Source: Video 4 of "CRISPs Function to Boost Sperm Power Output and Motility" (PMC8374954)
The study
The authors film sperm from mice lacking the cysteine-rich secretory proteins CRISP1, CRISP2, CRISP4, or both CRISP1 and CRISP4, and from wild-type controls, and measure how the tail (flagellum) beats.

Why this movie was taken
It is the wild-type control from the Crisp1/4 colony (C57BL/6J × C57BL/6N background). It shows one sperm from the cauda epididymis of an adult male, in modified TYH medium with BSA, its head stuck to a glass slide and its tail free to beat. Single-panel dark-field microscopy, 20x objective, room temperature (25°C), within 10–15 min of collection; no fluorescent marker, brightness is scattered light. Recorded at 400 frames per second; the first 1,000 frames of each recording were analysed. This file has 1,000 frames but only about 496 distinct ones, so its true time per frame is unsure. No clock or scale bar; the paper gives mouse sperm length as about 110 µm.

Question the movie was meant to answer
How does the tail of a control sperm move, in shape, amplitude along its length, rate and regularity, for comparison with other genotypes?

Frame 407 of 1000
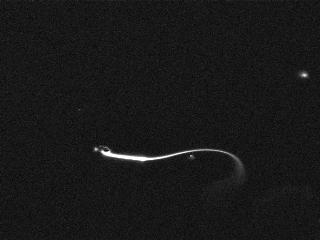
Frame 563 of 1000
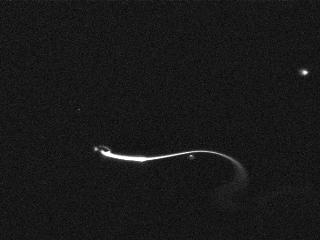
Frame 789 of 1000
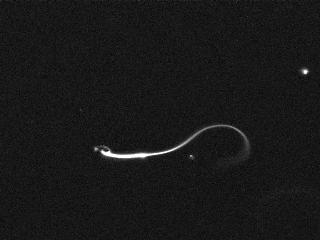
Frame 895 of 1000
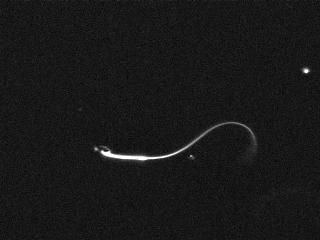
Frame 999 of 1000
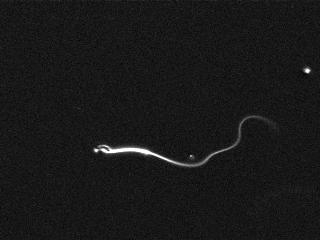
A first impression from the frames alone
A stroke is aborted, and its bend appears to return toward the base instead of running to the tip. Seen: near frame 630 the midpiece takes its opposite curve and pauses on a step in the kymograph. It then bends further the same way (frames 656 and 685) and holds its most extreme position until about frame 690 before letting go. Earlier notes followed the curve entering the principal piece and then reappearing in the midpiece. Known: flagellar bends in mammalian sperm normally travel base to tip. Inference: either the principal dynein side failed to switch off and sliding re-accumulated at the base, or a blocked tail pushed curvature back elastically. A real baseward bend, even for part of a stroke, would constrain models of dynein switching.

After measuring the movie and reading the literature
Sperm midpiece skips a stroke; no backward wave
Once in eleven strokes, the stiff base of one control mouse sperm's tail began to swing back, gave up and held its bend two to four times longer than in its other strokes, and no bend could be seen running back toward the head.

The proposed bend running back toward the head is not there, as far as this movie can show. That is one event in one cell.

What the reader saw in the midpiece is real. Near frame 630 it takes its opposite bend, hesitates, deepens the same bend and holds it to about 690. It keeps this bend for 82 file frames, against 22-44 in the other ten strokes, and reaches its strongest curvature of that sign at frame 671. The head also tips about 20 degrees beyond its usual range. No repeated frames fall in the event.

The reader's own test was a map of curvature against arc length and time. A bend enters the principal piece and moves outward, from s=36 px at frame 643 to 78 at 655. Behind it a trough, where the midpiece started to straighten, also moves outward, from s=6 at 643 to 96 at 675, becoming a full opposite bend. The re-bent midpiece then sends a second bend outward (669-703). All slopes are positive and a tracer-free measurement gives the same overall order. In frames 651-661 a nearly straight stretch separates the fading distal bend from the deepening midpiece. In stills, one bend fading while another grows nearer the head looks like one bend moving back.

Three measurements limit this. The trough is broad between s=42 and 66, where some columns peak in reverse order. The first bend cannot be followed across the particle at s=72-84; a crest reappears beyond it, and calling it the same bend is inference. And the tail rests at that particle during frames 643-659, though longer contacts elsewhere cause no such hold.

So the better account is an aborted switch: the midpiece began to reverse, gave up and re-bent. This cell often fits extra principal-piece bends into a midpiece cycle (22-26 bends to 11 strokes, but 13 to 11 at the strictest threshold). Video 2 does so more strongly. Video 1 has two long holds but only one principal-piece bend in each, so its whole tail pauses. Independent rhythms are therefore not a general explanation. In five other movies 0 of 301 tracks ran baseward; reversed in time, all 301 did.

Cause is untested: active switching, elastic push-back and contact cannot be separated without force or calcium data.

The paper does not report the event; its text calls wild-type beating periodic and its six figures show averages or two-mode loops. The nearest opened paper is the second-harmonic beat of tethered human sperm. What is left is one aborted stroke in one mouse sperm.

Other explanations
1. True baseward bend (about 4%). For: in stills the curve seems to leave the principal piece as the midpiece deepens; the reverse-ordered columns in the broad trough. Against: both maxima and the trough run tipward overall; a valley lies between the lobes; the tracker checks of 52 moving tracks in this movie tipward and neither exception is in the event (frames 209-219, in the duplicate-frame stretch, and 437-449, both at s about 80-103 in the blurred distal tail).
2. Elastic or hydrodynamic push-back without a travelling bend (about 15%, compatible with the best explanation). For: midpiece curvature rises as curvature at s=48-60 falls (frames 649-661), and the head tips. Not testable here: nothing measured separates passive from active bending.
3. Particle contact as trigger (about 15%). For: the tail lies within 4 px of the particle for frames 643-659 (18 frames), just as the stroke aborts. Against: longer contacts of 22, 22 and 40 frames occur without a comparable hold; midpiece relaxation is at its minimum by 643-645, when contact starts, although the tail was already within about 5 px at 637-641; Video 1 shows holds with no evident particle in its beat. Contact force and height were not measured.
4. Head pivot or tether slip only (less than 5% as whole explanation): the head does tip, but rigid rotation cannot change curvature.
5. Video artefact (less than 2%): no duplicates in the event; smooth frame to frame.

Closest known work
Nearest: PMC5680276 (opened, passages): tethered human sperm beat as a fundamental plus second-harmonic wave, both travelling down the tail. Same: two temporal components travelling down the tail. Differs: human, recurring superposition, no single missed midpiece switch in the passages read. Left as new: only one aborted midpiece stroke in one mouse sperm, with extra distal bends.
PMC8159377 (opened, passages): same tethered mouse sperm imaging; asymmetric mean shape and strong motor dissipation in the wild-type midpiece; no held stroke in the passages read.
PMC10063217 (opened, passages): curvature-control model; cites sliding control as favouring retrograde and curvature control anterograde waves.
PMC4354980 (opened, keyword search, no match): free-swimming mouse sperm with transient attachments.
PMC6249098 and PMC8048621: not opened, abstract openings only.

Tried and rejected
First tracers failed (start window missed the raised midpiece) and were replaced in a check. Tracing beyond s about 110 is unreliable in blurred frames, and at frames 203-213. A stationary ridge at the midpiece end (s about 30) and a spot at the particle (s about 78) are brightness artefacts; subtracting the particle over-corrected and left s=72-84 unreadable. Separate-rhythm claim for all held strokes: rejected, Video 1 shows one principal-piece bend per hold. Absolute frequency was not calibrated: frame intervals and quoted frequencies of the videos give no common frame rate. A check crashed and was redone as a check.

